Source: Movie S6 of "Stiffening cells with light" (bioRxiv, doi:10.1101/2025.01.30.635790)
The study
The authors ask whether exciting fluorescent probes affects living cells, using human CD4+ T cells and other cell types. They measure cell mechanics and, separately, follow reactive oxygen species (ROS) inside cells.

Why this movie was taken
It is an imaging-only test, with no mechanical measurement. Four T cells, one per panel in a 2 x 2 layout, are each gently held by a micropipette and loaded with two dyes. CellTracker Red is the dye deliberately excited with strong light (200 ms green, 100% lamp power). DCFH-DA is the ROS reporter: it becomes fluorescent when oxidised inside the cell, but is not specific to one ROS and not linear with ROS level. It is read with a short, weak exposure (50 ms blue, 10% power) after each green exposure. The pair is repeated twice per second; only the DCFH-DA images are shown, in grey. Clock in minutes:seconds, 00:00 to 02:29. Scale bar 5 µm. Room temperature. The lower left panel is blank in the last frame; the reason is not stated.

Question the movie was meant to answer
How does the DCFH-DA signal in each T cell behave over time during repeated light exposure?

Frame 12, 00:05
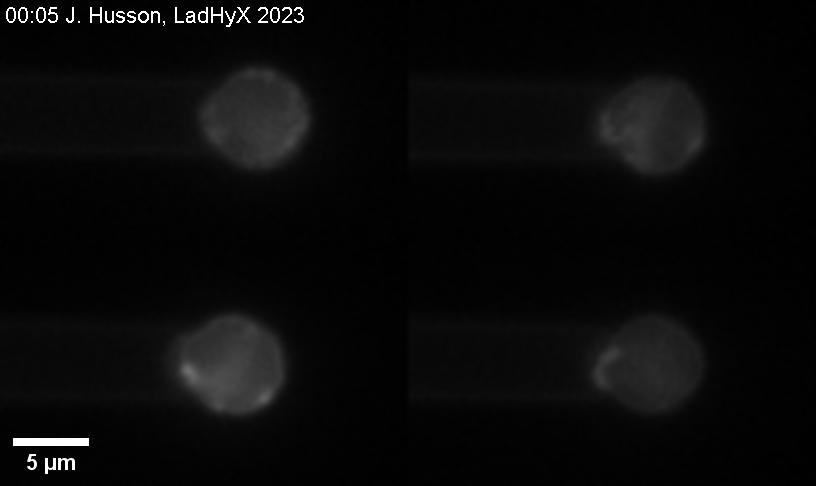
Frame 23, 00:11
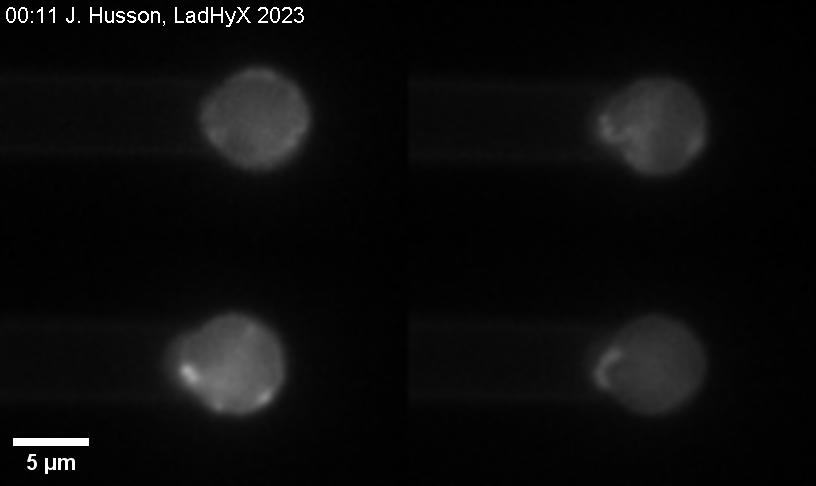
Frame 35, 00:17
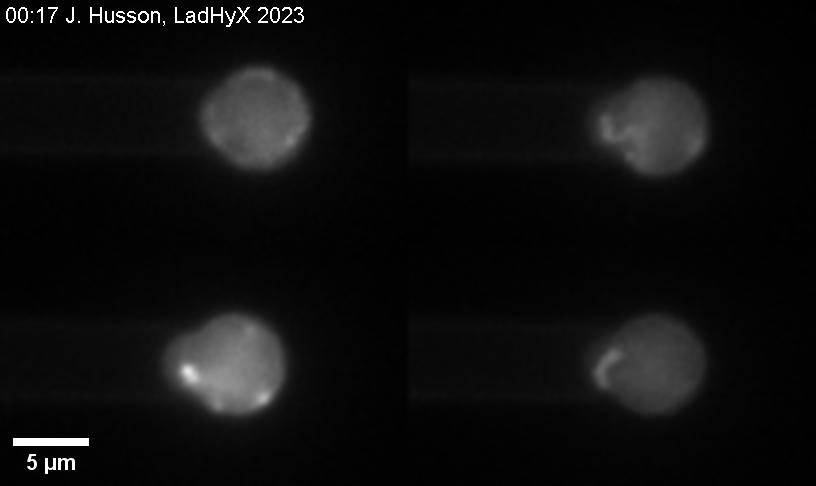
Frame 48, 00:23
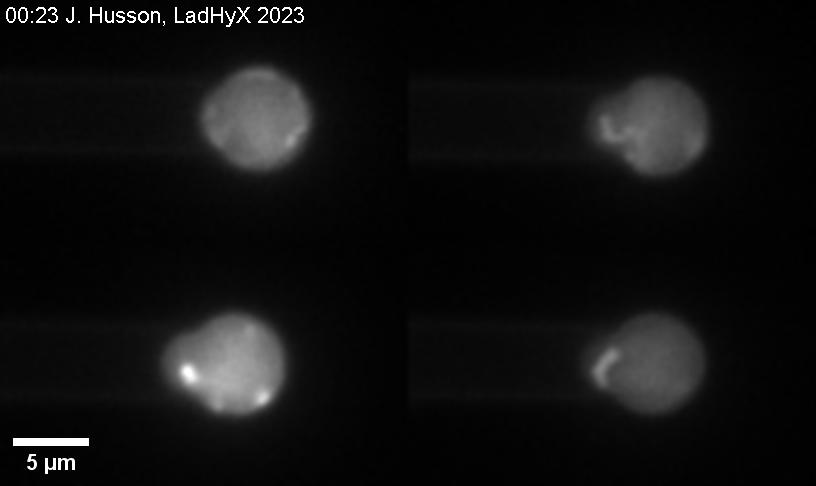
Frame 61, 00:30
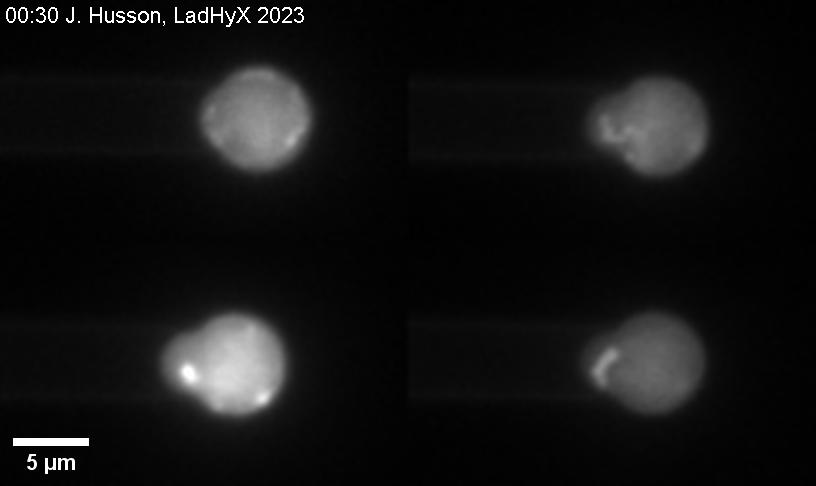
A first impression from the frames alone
Compact structures gain DCF contrast first, then lose it around the cell's burst. Seen: the lower left patch and edge spot sharpen up to about 00:23-00:29, then sink into the body through 00:37-00:46. The lower right crescent stays sharp until about 00:38 and is far less distinct by 00:51-00:56. The upper right strand fades more gradually. Inference: organelles may oxidize or trap probe first and then discharge dye or catalyst, as in lysosomal rupture or mitochondrial permeability change. Such a discharge could trigger the whole-cell acceleration. Masking by a brighter, thick body and saturation in the lower left patch are rival explanations.

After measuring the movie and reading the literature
Some bright cell spots fade faster than surroundings
In light-exposed T cells carrying an oxidation-sensitive dye, 6 of 10 measurable bright structures brightened and then lost their extra brightness faster than the surrounding cell faded, around and after the whole-cell signal surge; whether they leak dye or only bleach faster is untested.

What is missing comes first: no organelle marker, no dark pause and no unclipped second movie exist here, so leak and faster bleaching cannot be told apart.

Four T cells were lit strongly through CellTracker Red while DCF, an oxidation reporter, was read weakly. The first reader said that compact structures stand out early and then sink into the body around a whole-cell burst, and asked whether their absolute excess falls.

In the named structures it does: 3 of 4, the fourth (lower-left patch) being clipped f41-97. The crescent's excess goes from 18.1 at f60 to 7.8 at f129 and 4.2 at f180. The early gain in relative contrast is clear in 2 of 4 named structures. Three of 4 cells have a clear second acceleration, maximal at f61, f75 and f89. The three unclipped structures lose 0.012-0.018 per second before that, 0.028-0.035 from there to the body peak and 0.002-0.013 late; late body fading is 0.007-0.011.

Extending the test to every compact structure I could mark narrows the claim. Of 10 measurable, 6 lose faster than their surroundings; 5, in 3 cells, do so even once the body has stopped rising, where masking cannot explain it. Three rim spots fade like the body and one is not separable. The lower-left edge spot loses fast only in f61-95, so masking remains possible there. A synthetic crescent that only bleaches was read at 0.008-0.010 against 0.033 for the real one; small synthetic spots gave noisier values, 0.008-0.017 after the body peak. Cell edges soften slowly in 4 of 4 cells, leaving room for defocus.

The trigger idea is not supported. Extra-fast loss goes with and after the burst in two cells; only the lower-left edge spot loses clearly faster beforehand, and the upper-left spot peaks after that cell's weak rise. In the 5 structures budgeted, the whole excess is at most 0.7-2.3% of the later whole-cell gain. A leaking catalyst is untested.

Movie S5 does not repeat it: two patches persist through twelve cycles, though clipped. The preprint plots only whole-cell signal (Supplementary Fig. 1B) and suggests bleaching or leakage. Light-driven dispersal of dye from lysosomes (PMC8616321) is known; what is left as new is the timing of DCF loss in unidentified T-cell structures. Unclipped data with organelle markers and a dark pause at the excess peak would decide between leak and bleaching.

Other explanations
1. Faster local bleaching after local precursor is used up (about 35%). For: structures may concentrate CellTracker Red (not shown in this movie); decay to a residual fits. Against: near body bleaching rate before the burst in strand and crescent and slow late, though hidden production could mask this. Not excluded.
2. Masking by the brighter body, with exclusion of new dye from the structure's volume (about 15% as sole cause). For: a share of 0.12-0.32 of the light path (bleaching raised 1.3x), or 0.19-0.5 (measured bleaching), would remove the need for loss; it is the leading rival for LL edge. Against: 5 of 10 structures keep falling fast when B falls slowly.
3. Defocus or shape change (about 10%). For: edges soften in 4 of 4 cells. Against: stable while the crescent fades; rim spots in the same cells did not fade fast.
4. Clipping: real in the lower-left patch only.

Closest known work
Nearest opened: PMC8616321. It states that under blue light acridine orange damages lysosomal membranes and vesicles flash as concentrated dye dilutes into the cytosol. Same: light, dye-rich structures, dye dispersal. Differs: that dye is itself the lysosomal stain, organelle known, HeLa cells. Left as new: the timing of DCF loss in unidentified structures against the whole-cell DCF rise, in T cells excited through CellTracker Red.
PMC9146742 (opened): models laser-driven TMRM release from heart mitochondria. Same: light-induced loss of dye from an organelle. Differs: potential-sensing dye, no whole-cell oxidation rise.
PMC9329753 (opened passages): cites DCF formation in illuminated cells with a mitochondrial photosensitiser; no structure kinetics in the passages read.
PMC10152677 and PMC10459729: search abstracts only; DCF in guard-cell mitochondria, and real-time lysosomal permeabilisation.
From memory, not found in searches 21 and 27: Karlsson and colleagues on lysosomal iron and DCF; Swift and Sarvazyan on DCF in heart cells.

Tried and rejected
A band-pass measure was replaced because a brighter neighbouring body lowers it. 'Bleaching plus masking explains everything' was dropped when 5 of 10 structures kept falling with B falling slowly. 'Every compact structure loses dye' was dropped after a check: 3 of 10 fade like the body and 1 is not separable. The one-structure budget ruled out visible DCF from it as the burst's source. A first version of the extended test returned no output and was rerun with fewer frames. S5 could not be measured for clipping. First crops missed parts of the cells.

